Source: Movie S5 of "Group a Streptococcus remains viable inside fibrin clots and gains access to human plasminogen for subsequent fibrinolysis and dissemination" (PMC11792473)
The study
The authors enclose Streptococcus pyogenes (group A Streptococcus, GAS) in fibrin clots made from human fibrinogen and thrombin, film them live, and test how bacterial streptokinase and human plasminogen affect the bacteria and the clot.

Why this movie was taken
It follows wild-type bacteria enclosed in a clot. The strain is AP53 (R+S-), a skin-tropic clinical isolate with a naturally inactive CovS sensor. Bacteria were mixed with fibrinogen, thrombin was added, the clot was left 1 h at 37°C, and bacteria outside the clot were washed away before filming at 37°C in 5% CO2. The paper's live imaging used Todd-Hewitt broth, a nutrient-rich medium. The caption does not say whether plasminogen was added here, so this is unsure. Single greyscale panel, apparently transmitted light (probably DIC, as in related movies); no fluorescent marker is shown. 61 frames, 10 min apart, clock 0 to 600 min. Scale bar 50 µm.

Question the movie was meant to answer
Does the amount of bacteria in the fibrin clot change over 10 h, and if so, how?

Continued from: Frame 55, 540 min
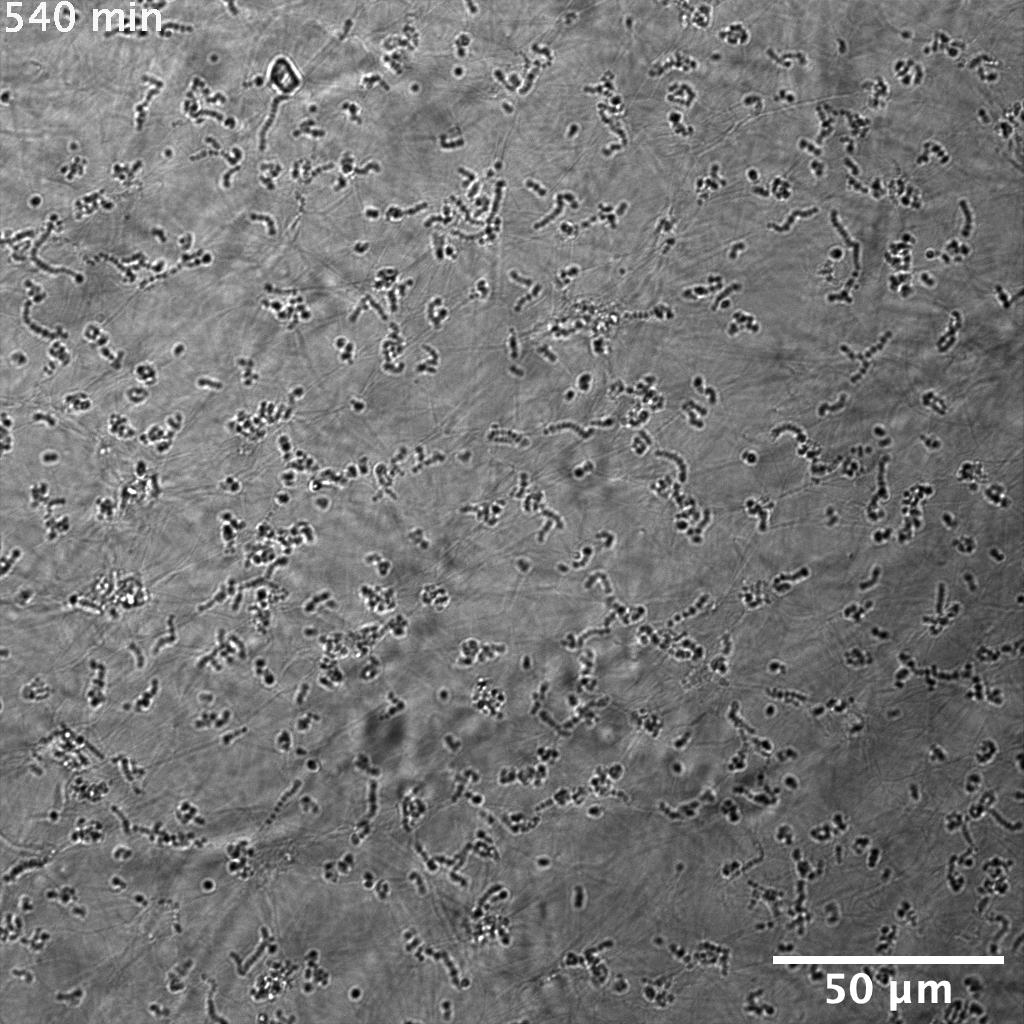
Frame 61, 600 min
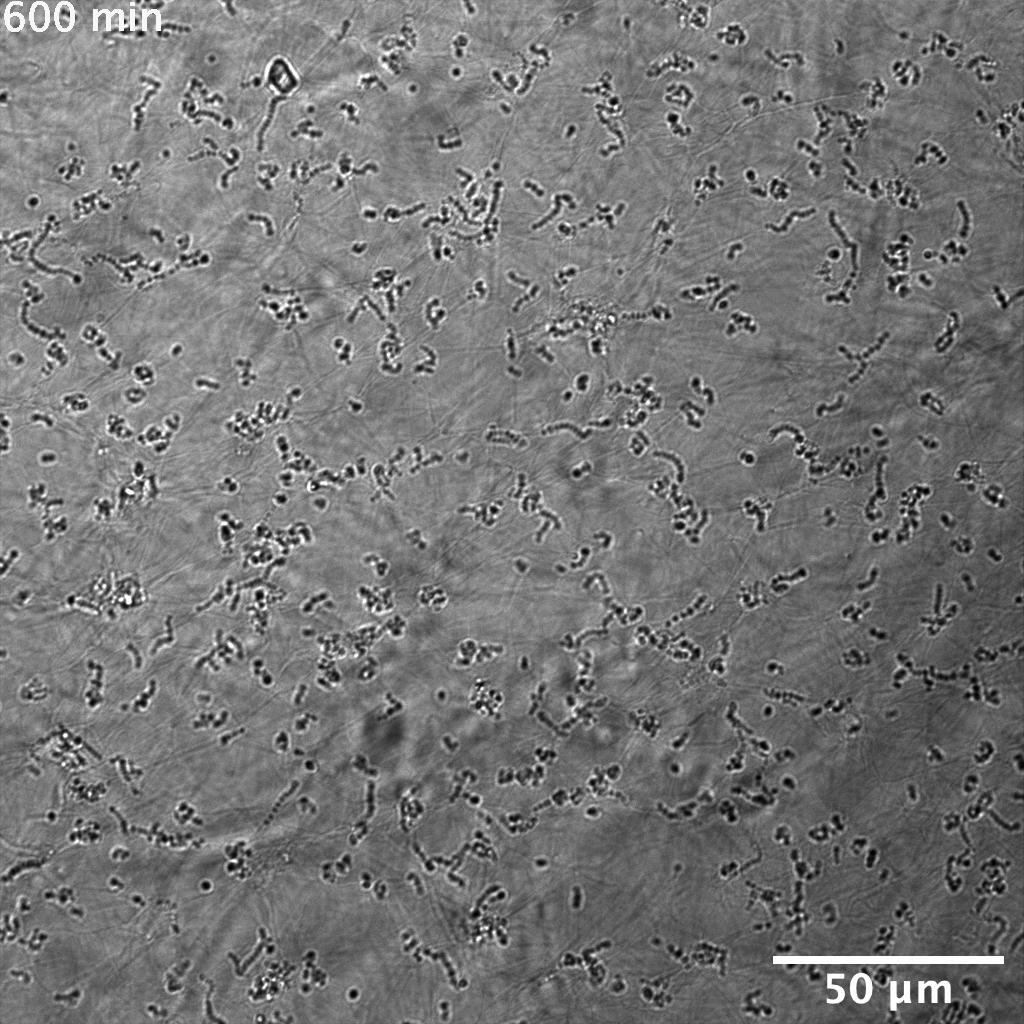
The bacteria end the ten hours as they were in the earlier notes, neither multiplying nor leaving, and the fibrin mesh still holds them. Over this last hour, lone cocci, branched chains and compact clumps match one to one apart from a small shared drift, and fibres still run between them without cleared zones.

For the movie's question, the amount of bacteria in this part of the clot stays essentially constant because neither growth nor loss is visible, not because the two balance. The clot therefore retains the cells, but the movie does not show that fibrin arrests or kills them. Staining for membrane integrity or plating cells recovered from the clot would separate living arrest from death.

Wild-type AP53 carrying a streptokinase gene was evidently not enough to open this clot. Missing plasminogen is one explanation: in earlier work with plasminogen-free fibrinogen, the same strain dissolved clots quickly only when plasminogen was added (PMC8230121). It is probably not the whole answer, because in a companion movie of this strain, whose caption names no plasminogen, labelled fibrin collapses between about 300 and 340 min. Inactive cells secreting little streptokinase therefore remain at least as likely.

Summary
Thrombin-made fibrin forms a fibre mesh that holds group A Streptococcus as single cocci, pairs, chains and clumps. Two processes could change their amount: division, which lengthens chains and enlarges clumps, and fibrinolysis, in which streptokinase activates plasminogen to plasmin, cuts fibrin and frees cells.

Neither becomes visible. In the first hour the absence of growth could have been lag. By 120 min, chains should have nearly doubled in 40 minutes if growing well, but they kept their lengths. From 200 to 600 min, lone cocci remained lone, no colonies appeared and the typical chain length stayed the same to within a few percent, so essentially all visible cells were arrested, dead or growing extremely slowly. The only clear movement was shared: cells and fibres shifted together by about 13 µm, fastest early on, probably stage or gel drift. A focus shift, mostly in the first two hours, made some cells and thin chains clearer without adding any. Fibres still reached the clumps at 600 min, so visible clot lysis did not occur. Missing plasminogen or weak streptokinase output could each explain that.

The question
The amount of bacteria in the imaged part of the clot stays essentially constant over 10 h. The frames at 0, 120, 360 and 600 min show this best: allowing for the shared drift, nearly all chains, clumps and lone cocci can be matched, with no expanding clusters and no cleared fibrin. Constancy therefore reflects little growth and little loss, not a balance between them.

The movie answers the question clearly for this field and focal plane, but only partly for the whole clot, because other depths and fields are unseen. It does not show whether cells are alive, or whether fibrin, preparation or the medium stopped their growth.

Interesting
1. Isolated cocci and crowded clumps are equally inactive, which suggests a shared cause rather than local crowding. Fibrin may not be that cause on its own: in a companion movie of the same strain, many chains lying where the clot has already cleared also show no obvious growth from about 340 to 540 min. Preparation or filming conditions are therefore real alternatives. I am confident of the pattern, not the cause. Unclotted cells filmed in the same dish, viability staining, and regrowth after clot digestion would test it.

2. The same strain behaves differently towards fibrin in the companion movie whose caption names no plasminogen: labelled fibrin collapses between about 300 and 340 min, whereas this clot stays intact for 10 h. Earlier work with plasminogen-free fibrinogen found no rapid dissolution unless plasminogen was added (PMC8230121). Traces of plasminogen, clot thickness, or active bacteria outside the field could make the difference; my confidence in any one is low. Measuring plasminogen and plasmin activity in each clot, with a plasmin inhibitor as control, would separate them.

3. Widely separated cells move by the same distance, with spacing across the field constant to within about 0.1%, so the clot neither contracts nor swells, and the cells keep dense outlines without obvious autolysis. This suggests a stable gel under little change of load, and intact walls; I am fairly sure at this resolution. Embedded beads and membrane-permeability dyes would test both.

